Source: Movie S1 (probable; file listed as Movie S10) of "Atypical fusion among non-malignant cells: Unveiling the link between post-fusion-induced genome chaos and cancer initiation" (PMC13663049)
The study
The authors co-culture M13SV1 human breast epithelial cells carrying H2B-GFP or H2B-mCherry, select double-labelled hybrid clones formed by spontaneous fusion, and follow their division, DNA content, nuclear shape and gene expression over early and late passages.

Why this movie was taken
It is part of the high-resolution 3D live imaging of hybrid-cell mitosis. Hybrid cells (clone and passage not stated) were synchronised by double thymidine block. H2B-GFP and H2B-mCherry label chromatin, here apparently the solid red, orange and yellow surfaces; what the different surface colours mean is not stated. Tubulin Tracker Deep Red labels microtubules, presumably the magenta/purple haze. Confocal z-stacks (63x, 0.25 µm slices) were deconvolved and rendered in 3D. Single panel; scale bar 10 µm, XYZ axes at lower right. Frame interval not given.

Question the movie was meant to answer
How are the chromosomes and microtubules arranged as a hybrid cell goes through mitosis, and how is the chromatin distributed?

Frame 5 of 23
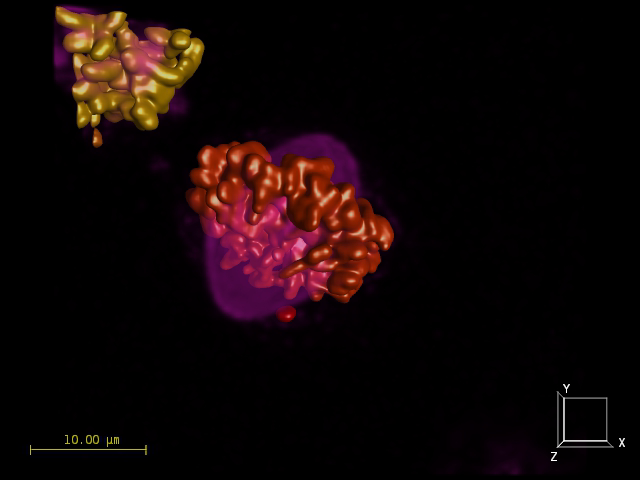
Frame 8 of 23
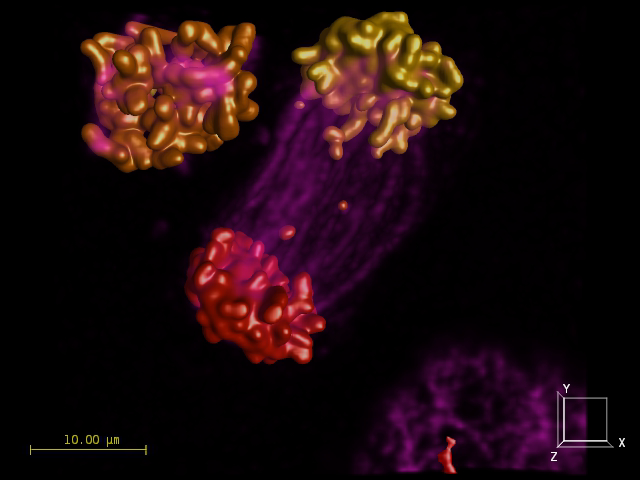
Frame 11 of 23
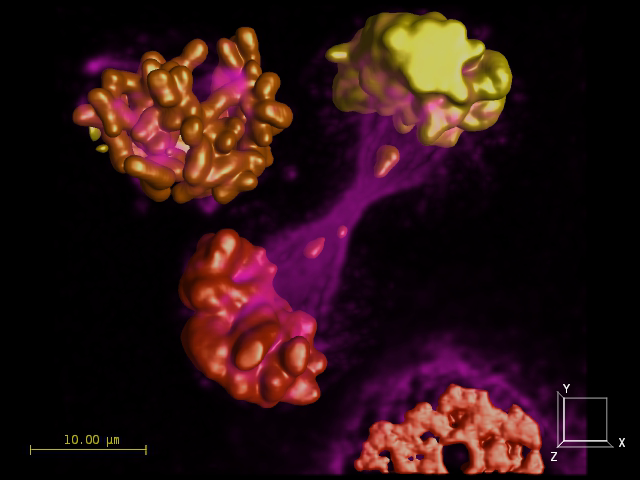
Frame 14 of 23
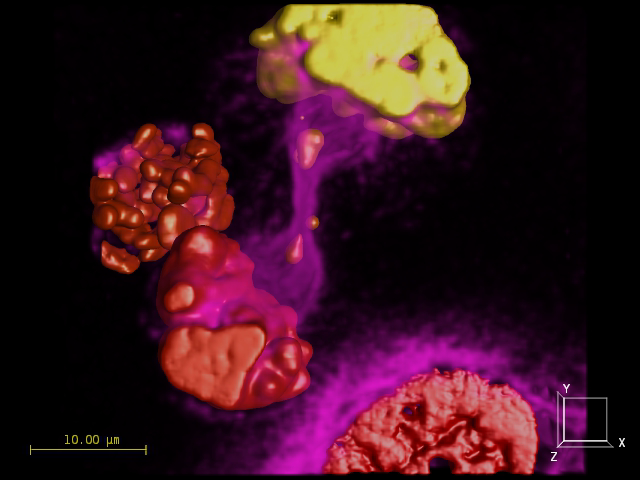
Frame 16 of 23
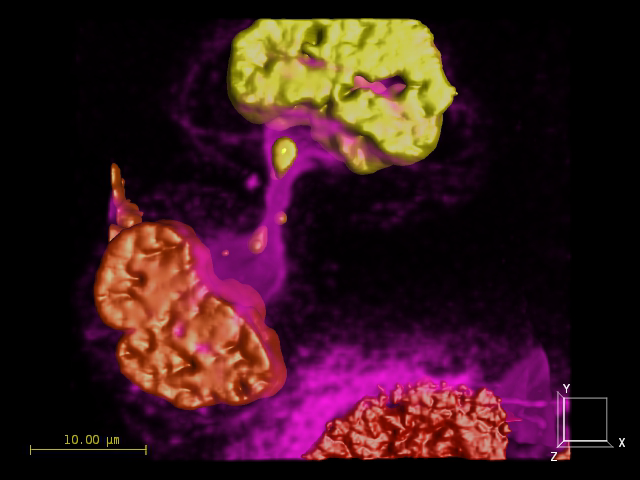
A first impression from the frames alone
Both daughter nuclei may re-form around holes inherited from a hollow chromosome ring. Seen: before anaphase the chromosomes form a ring-like array with tubulin visible through its middle, and the array is still open in frame 6. By frames 13-15 the far chromatin mass has a notch and then a rounded hole. The near mass is horseshoe-shaped, with tubulin in its concavity. The far hole becomes a cleft with tubulin signal that narrows by frame 22, while smaller tubulin-positive gaps lie inside the near nucleus in frames 16-19. Known: prometaphase chromosomes can form a ring around the spindle, and nuclei can re-form with holes when the chromosome disc is not compacted evenly. Inference: with a large hybrid genome the disc may be too wide to close, so each daughter inherits a toroid that seals around leftover microtubules. This would link spindle geometry to lobed hybrid nuclei. The notes treat the cleft only as a local feature of the far nucleus.

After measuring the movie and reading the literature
Clipped 3D view suggests holes in daughter nuclei
In the one dividing fused breast cell shown, one of two daughter nuclei has a cleft with microtubule signal, but the impression that both re-form around holes inherited from a chromosome ring comes largely from the edge of the imaged volume slicing through them, and no hole can be followed from ring to nucleus.

The test that would decide this, reslicing the raw stack, cannot be run, and no parental-cell movie exists. What follows concerns one division and its two daughters. The idea was that a hybrid with a large genome builds a chromosome ring too wide to close, so both daughter nuclei re-form around inherited holes.

The ring is a rosette whose centre is not open. Bare tubulin, told by its colour from tubulin lying over chromatin, covers 0-12 of 3300 central pixels in frames 1-6, while the same test finds 1915-4732 such pixels in the exposed half-spindles around it. Frame 6 has a loose dark patch. 

Between plate and telophase the history is unclear. By eye, the separating masses have no opening in frames 7-10, but a hole mask returns dim enclosed regions up to 1.8 um2 in the far mass in frames 9-10. I take these as gaps between chromosome arms; closure is not proven.

The notch, hole and horseshoe then appear as the daughters cross the edge of the imaged volume. The largest flat bright patch rises from at most 301 px to 12838 px on the far mass, and from 240 px (frame 10) to 6376 px (frame 16) on the near mass. In the near nucleus, an enclosed concavity of 4.2-5.5 um2 in frames 14-15 is at most 0.8 um2 by frame 16, and the small inner gaps contain no bare tubulin.

In the far nucleus something lasts. A tubulin-positive cleft grows from 1.3 to 5.6 um2 by frame 19 and shrinks to 2.9 um2 by frame 22, beside pits with almost no tubulin. Most of its pixels have chromatin behind them; up to 233 px do not, and a few are black. I read it as a groove between lobes; a local passage stays possible. So 1 of 2 daughters has a cleft, and 0 of 2 has a proven hole. Cause is untested.

Repetition is thin. The main file is identical to S1, and MOESM13 matches S2 in 15 of 15 sampled frames. Only S3 is informative: 0 of 1 has a through-hole, though one uncut daughter dimples briefly.

The paper describes lobulated, invaginated hybrid nuclei and rounder parental ones, and I found no mention of holes. Main figures could not be opened. Toroidal nuclei are published as an instability marker, as is lobulation from stray telophase microtubules. What remains new is one live example of a microtubule-containing cleft in a hybrid daughter.

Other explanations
1) The far nucleus alone (1 of 2) is a transient toroid or has a through-passage around microtubules (about 15%). For: bare tubulin and black pixels in the cleft. Against: they are a minority; edge notch in f13; no depth data. 
2) Both daughters inherit holes from a hollow plate (about 3%). For: rosette, loose patch in f6, dim regions in f9-10. Against: plate centre 0-12 of 3300 px bare; 0 bare px in near gaps; near concavity short-lived. 
3) Cleft tubulin is only veil or haze from another depth (about 7%). For: veil lies over chromatin elsewhere. Against: confined to the cleft, with tubulin-free pits alongside.

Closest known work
Nearest opened: PMC10822581, toroidal nuclei with cytosolic components in the void, a marker of chromosomal instability. Same: opening with cytoplasmic content. Different: fixed interphase nuclei, no history from the plate. It cites PMC8032240, which could not be opened. 
PMC9302971 (opened in part): spindle-dependent anaphase defects give lobed, fragmented daughters; KIF22 mutants. 
PMC4350100 (opened in part): misplaced telophase microtubules give lobulated nuclei; YB-1 knockdown. 
PMC13672370 (opened in part): microtubule-driven nuclear deformation after mitotic slippage, not cytokinesis failure. 
PMC10668030 (abstract only): closure of envelope holes around spindle microtubules. 
Left as new: only one live example of a tubulin-positive cleft in a hybrid daughter nucleus.

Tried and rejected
Near-nucleus spot detector mixed spots with rim and veil; discarded. The S3 dimple darkness score peaked at f12 (85 px, ratio 0.45) but late chromatin texture gave 64 px and 0.39 at f23, so it is not specific; the dimple rests on viewing. The enclosed-hole mask is sensitive to veil and to gaps between arms and gives small regions in most frames, including f7-10. My first-version statement that no opening is visible in f7-10 was too strong and is withdrawn as proof. In a check the far boxes for frames 9-10 (473 and 244 bare px) include midzone outside the mass and cannot decide. The colour test assumes rendered B/R tells bare tubulin from tubulin over chromatin. Literature searches for rings, donut nuclei and disc compaction gave no direct match.

